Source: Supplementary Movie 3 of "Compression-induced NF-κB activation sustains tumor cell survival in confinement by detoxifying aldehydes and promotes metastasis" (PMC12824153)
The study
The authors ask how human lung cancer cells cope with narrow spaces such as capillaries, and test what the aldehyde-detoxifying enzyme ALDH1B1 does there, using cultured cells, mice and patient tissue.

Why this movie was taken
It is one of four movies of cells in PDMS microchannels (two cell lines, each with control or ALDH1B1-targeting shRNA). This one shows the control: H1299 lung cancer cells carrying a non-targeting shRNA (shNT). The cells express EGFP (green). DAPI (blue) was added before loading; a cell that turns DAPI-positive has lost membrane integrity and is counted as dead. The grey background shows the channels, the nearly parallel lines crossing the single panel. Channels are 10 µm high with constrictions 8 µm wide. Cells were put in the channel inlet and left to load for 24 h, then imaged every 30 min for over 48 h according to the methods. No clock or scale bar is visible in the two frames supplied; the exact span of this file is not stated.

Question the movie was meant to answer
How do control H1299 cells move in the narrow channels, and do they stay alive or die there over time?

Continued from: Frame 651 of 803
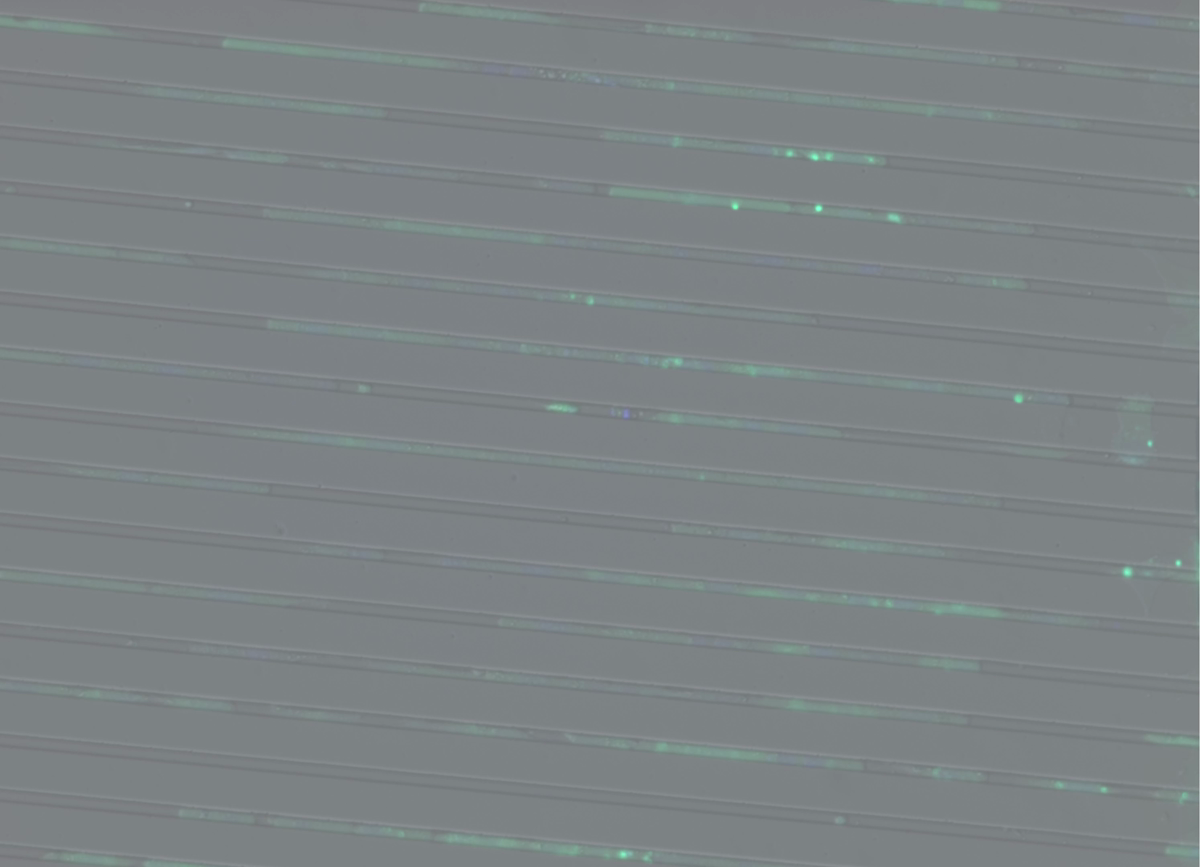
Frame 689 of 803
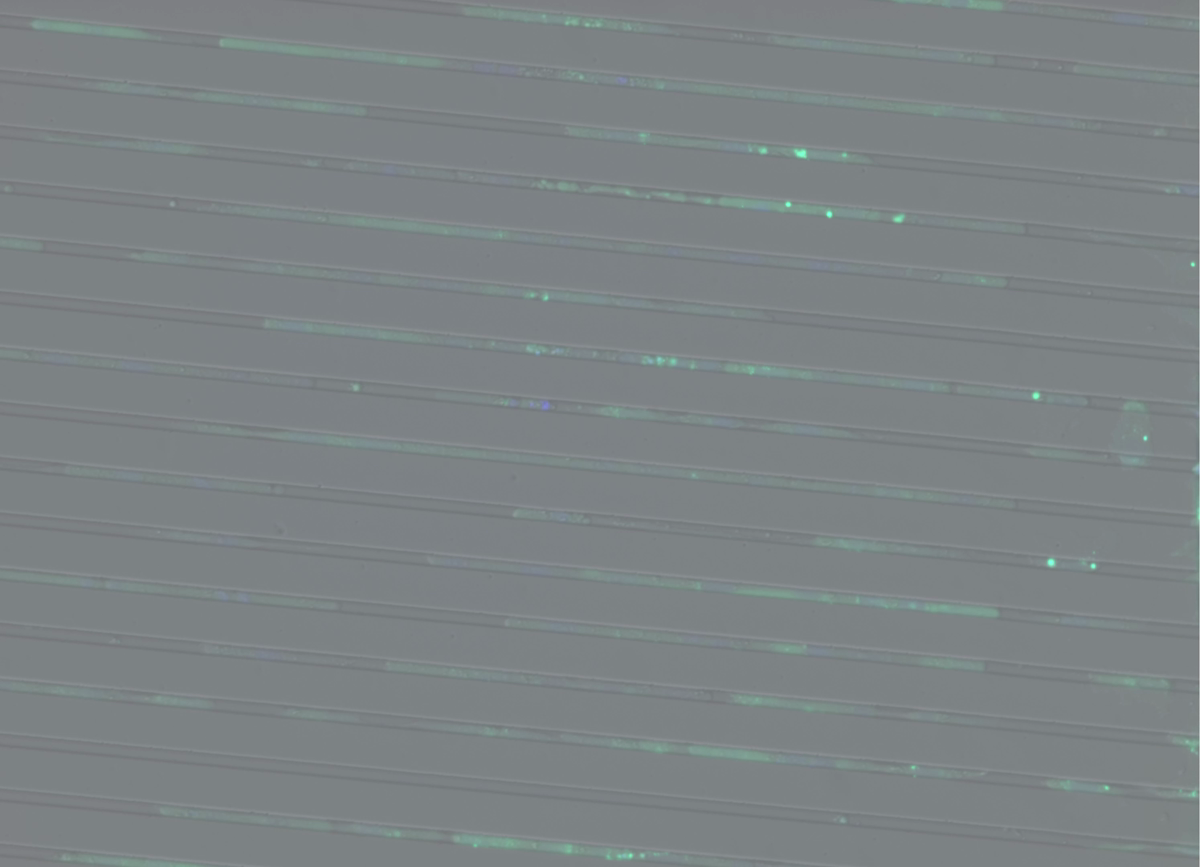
Cell death is spreading in these control H1299 trains. The second corpse now carries a strong DAPI focus with smaller specks beside it, and it moves outward, keeping ahead of the advancing train. The EGFP-bright leader in front of it suddenly stretches into a long, thin body, loses more than half of its EGFP, and a compact DAPI nucleus becomes visible at its rear; it is probably beginning to die too. The suspected third death gains support: that cell's nuclear specks give way to one small DAPI-positive spot, now lying within the smooth EGFP of a neighbouring cell.

Stress takes other forms. In one inlet train, the smooth front cell suddenly extends late as a string of EGFP granules, suggesting blebbing or fragmentation, while a round body moves inletward, so these bodies do not always travel with the front. Another train becomes granular at two sites. None of these shows strong DAPI.

Overall outward progress falters: tracked cell segments now move outward only about half the time, with more than a quarter moving inletward, whereas earlier about four in five moved outward. Still, one leader leaves its nearly stationary follower well behind, and another backs up until an advancing neighbour meets it. The spread cell still bridges its channels.

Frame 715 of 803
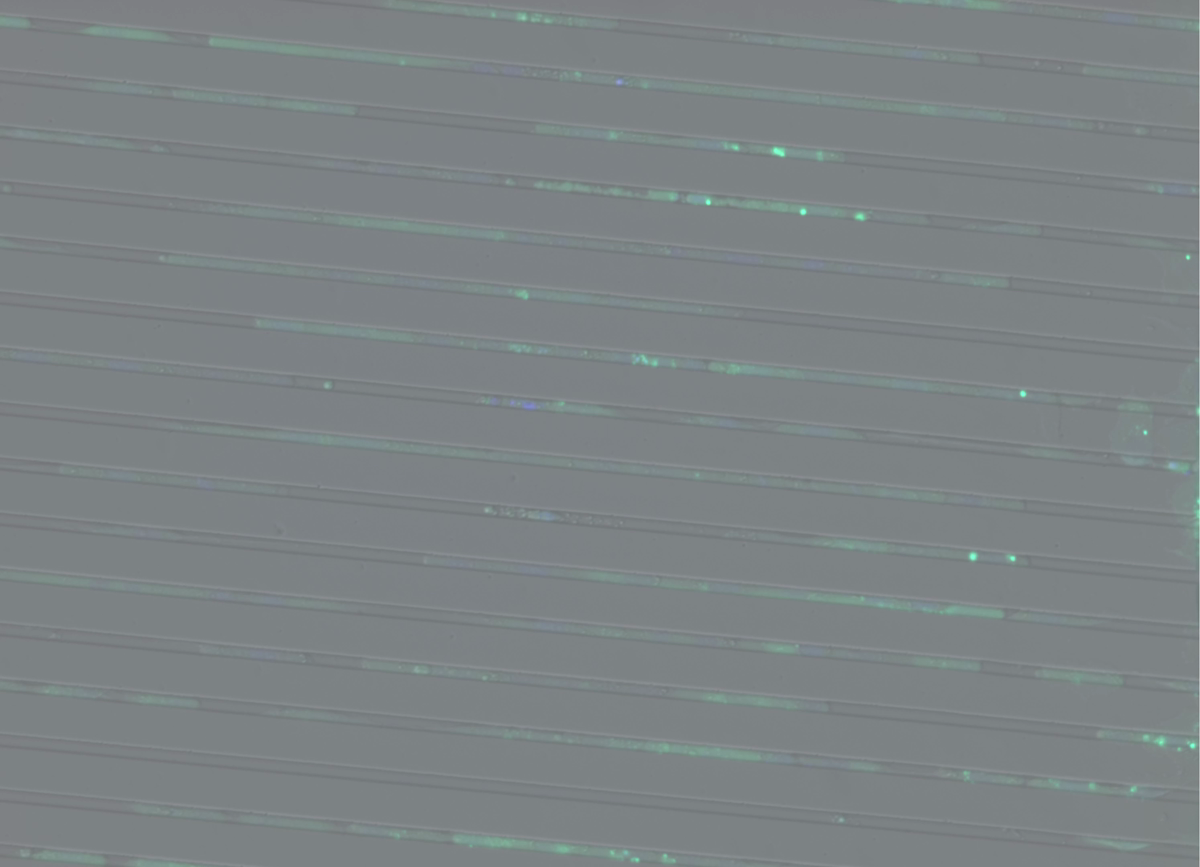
More of these control H1299 cells are dying. The leader in front of the second corpse loses nearly all of its remaining EGFP, leaving a compact DAPI-positive nucleus with a few granules, so it has very probably died. The small DAPI-positive spot in another train brightens further and drifts slightly outward within smooth EGFP, as expected of condensed DNA carried or engulfed by a living neighbour. At the tip of a third train, a cell that had been crawling fast stops, breaks into EGFP granules and leaves a granular trail. It still holds its EGFP around a broader DAPI nucleus, so it is arrested and stressed but its membrane has not clearly failed. The second corpse is pushed outward as the living cell behind closes the gap.

Other stressed cells hold on. The string of granules leading one inlet train thickens into patchier but fuller EGFP, which weakens fragmentation, while one round body races ahead of its companions. In another channel, two round bodies advance together with constant spacing on either side of a faint nucleus, so one dim living cell probably carries them.

New cells still enter and crawl outward. Near the outer edge, one shortens toward the inlet as another appears ahead: division, or reversal plus a cell re-entering.

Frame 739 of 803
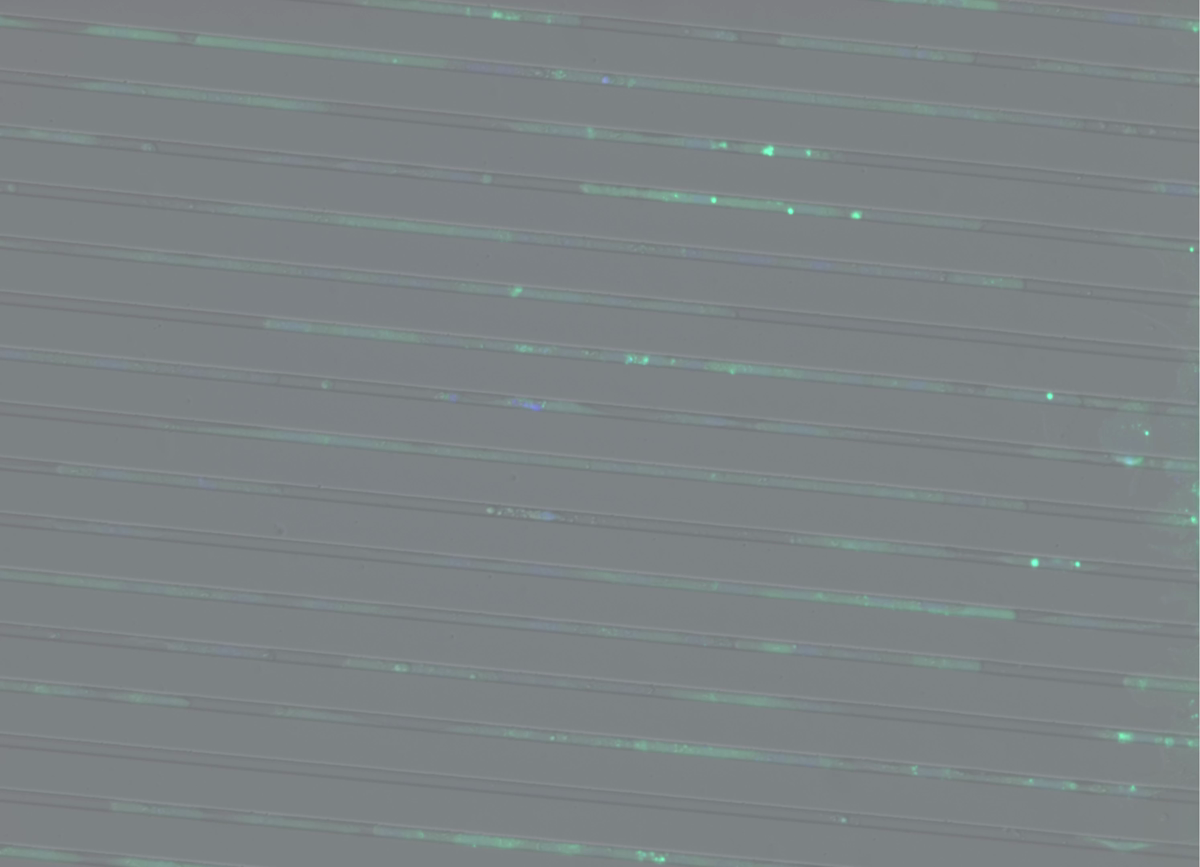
Several H1299 cells reverse toward the inlet, so outward polarity stays weak in part of the population. The two round bodies return inletward with nearly constant spacing, with the faint nucleus of the same dim cell still between them. A cell nearer the inlet first elongates outward, then has withdrawn almost out of the field. Elsewhere leaders still creep outward, and in one train a nucleus condenses and then splits into two, so division continues alongside death.

The leading granular inlet cell pulls its tip back and becomes shorter, brighter and smoother, leaving a small body ahead. This favours recovery by contraction, and against fragmentation. The spread cell thins while EGFP gathers at its lower foot, where a compact body with a DAPI patch arrives from the inlet; it may be withdrawing or being joined by another cell.

The granulated train tip stays arrested: it keeps its place, its EGFP and its compact nucleus unchanged while its trail fades, so it is stressed but not clearly dead. The small DAPI-positive spot moves outward with the EGFP around it. The living cell behind the second corpse now extends past it, so the corpse lies within or beneath that cell. The dead leader's nucleus shifts further outward ahead of them.

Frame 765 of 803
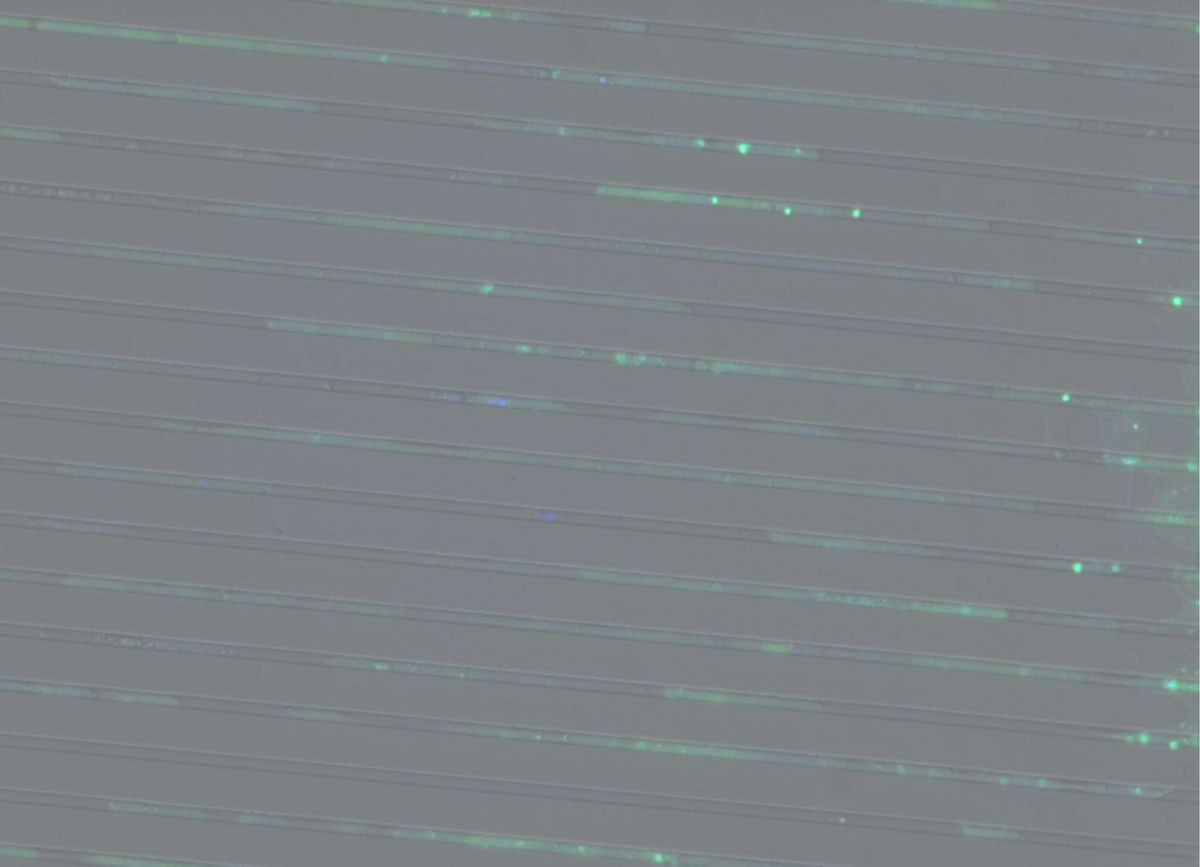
Another H1299 cell death is now convincing: the granulated cell at the train tip loses all its EGFP in one step late in the interval and leaves only a compact, stationary, strongly DAPI-positive focus. It had kept its EGFP since it stopped and granulated, so granulation came well before the membrane failed; cytosol then leaked from around condensed DNA. Further along, the dead leader's nucleus brightens in place. The second corpse moves outward inside the outline of the living cell that reached it, as if carried or engulfed. The small DAPI-positive spot in another train hardly moves with its host.

Most cells remain EGFP-positive and motile. A short cell near the inlet moves outward more than twice its own length, and another entering cell reaches the rear of the train ahead. Meanwhile the two round bodies keep travelling inletward together with a faint nucleus between them, supporting one dim cell as their carrier. The leading granular inlet cell retracts slightly and stays bright, but survives.

The cell spread between channels thins further as EGFP and a DAPI patch persist at its lower foot, so it is probably withdrawing. A fine EGFP-poor granular trail also appears at the outer edge, perhaps a stressed cell or its remains.

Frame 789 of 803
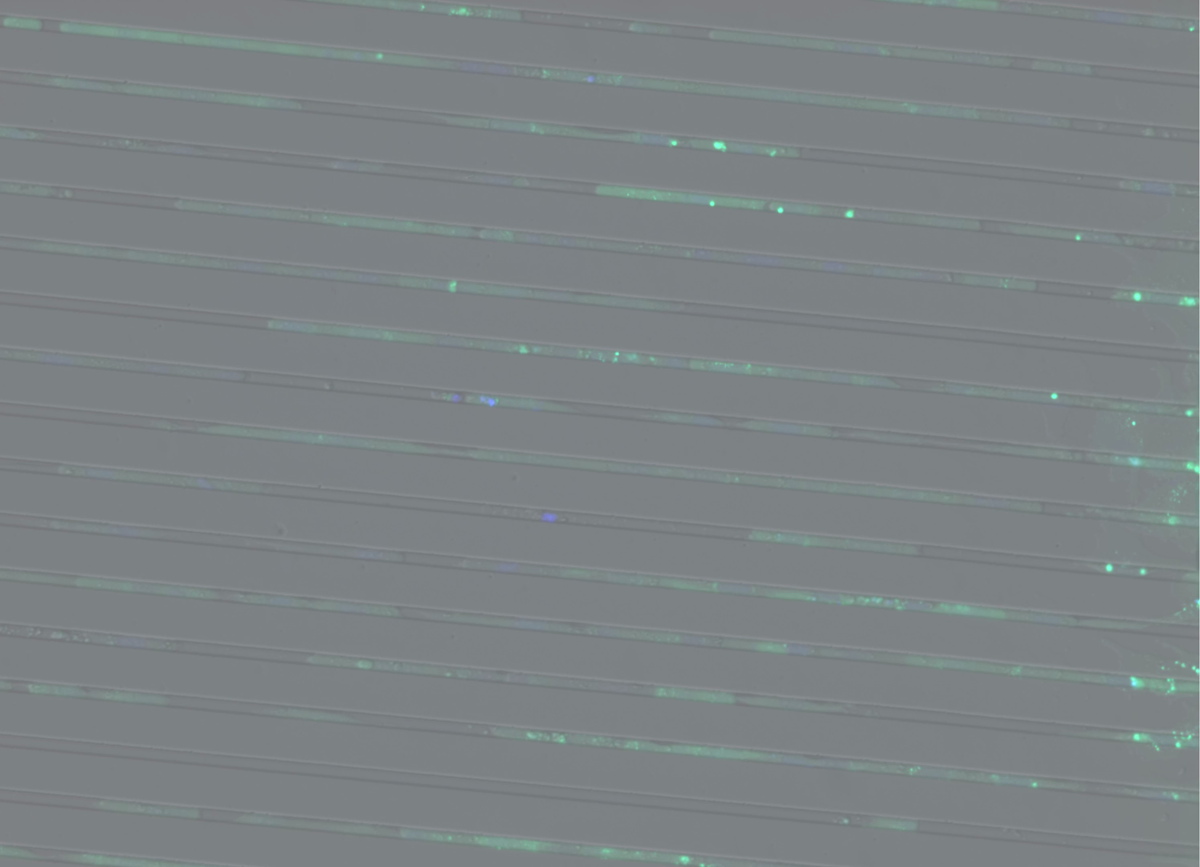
Stress is now intensifying among the H1299 cells nearest the inlet. Two EGFP-bright cells there break up into granules, some outside the channel walls, and a cell spread under the PDMS turns granular too. One has a DAPI focus beside its EGFP, so blebbing or early apoptotic fragmentation is plausible, but EGFP persists and no death is certain. Deeper in, one train becomes granular behind a front part that stays bright, and another condenses granules at its tip.

Migration nevertheless continues. A short solitary cell crawls outward nearly twice its own length, and two cells carrying round bodies enter from the inlet and move outward, while the paired round bodies keep going inletward. The granular trail at the outer edge gives way to dim, smoother EGFP, and a similar EGFP-poor granular stretch in another channel moves outward, which favours living, dim cells over remains.

The dead stay dead and grow brighter with DAPI. The corpse at the train tip keeps its place in an empty stretch, and the dead leader's nucleus holds almost still too. The second corpse drifts outward within the EGFP-positive cell around it, which fits adhesion or engulfment better than flow, since the free corpses do not follow.

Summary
Control H1299 cells fill the channels as elongated plugs. They probably advance by actin protrusion, rear contraction and wall friction, though this movie images none of these. No clock is visible, so I give frames; each image is held for about 12 frames, so at 30 min per image the file would cover about 32 h.

By frame 101, cells move away from the crowded inlet at very different speeds, and trains loosen as leaders outrun followers (frames 101–301). Some cells stall or reverse, so flow or pushing from behind cannot be the only driver. Cells also divide throughout: at least a dozen faint DAPI nuclei condense into a band and split in two (frames 139–739). The faint, moving DAPI patches are therefore mostly nuclei of living cells. Net outward movement weakens after about frame 650.

The first clear death comes by frame 301. From about frame 615, four more cells die or very probably die: one tip cell (615–651), one in another train (639–701), the leader ahead of the first of these (665–715) and a granulated tip cell (751–765). A loose DAPI-positive remnant also enters from the inlet at frame 577. By frame 789 inlet cells are turning granular, yet most visible cells keep EGFP and many still migrate.

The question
Control cells move actively and individually, mostly outward from the inlet, with variable speed, pauses and reversals. About four in five tracked cell segments move outward in the first 265 frames, but only about half do so after frame 650. Most cells stay EGFP-positive without strong DAPI to the end and keep dividing. About five die within the channels, four of them late, so survival with few deaths is answered fairly clearly. The rate is only partly answered: cells enter, leave and divide, and late granular cells are unresolved. In the matching ALDH1B1-knockdown movie, far fewer EGFP-positive cells occupy the channels and strong DAPI spots accumulate from the start. This fits protection by ALDH1B1, but one movie of each kind, with different loading, cannot prove it.

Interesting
First, confined cells divide along the channel, and several daughters move in opposite directions (frames 165–215, 527–589). Another cell reversed after touching its neighbour (frames 189–227). Division and contact may both reset polarity. I am confident of division, less of the reset. In HeLa cells, stronger confinement delayed mitosis and induced death (PMC3382600). Histone and centrosome reporters, with tracking of sister directions, would test it.

Second, three sets of remains end up within the outline of a living cell and then move with it: the first corpse (frames 351–427), the second (739–789) and the small DAPI spot (677–789). Free corpses mostly stay put. Adhesion or engulfment is likely, and would keep channels passable; cancer cells are known to phagocytose other cells (PMC6695441). Confocal imaging of differently labelled living and dying cells, with phagocytosis inhibitors, would separate these.

Third, one granular cell becomes smooth again (frames 689–765), while another stops, stays granular with its EGFP intact, and then loses it in one step (frames 701–765). Granulation may be a partly reversible stress state before membrane failure. Confidence is moderate. Single-cell tracking with membrane, lysosome, caspase and aldehyde or lipid-peroxidation reporters could identify it.

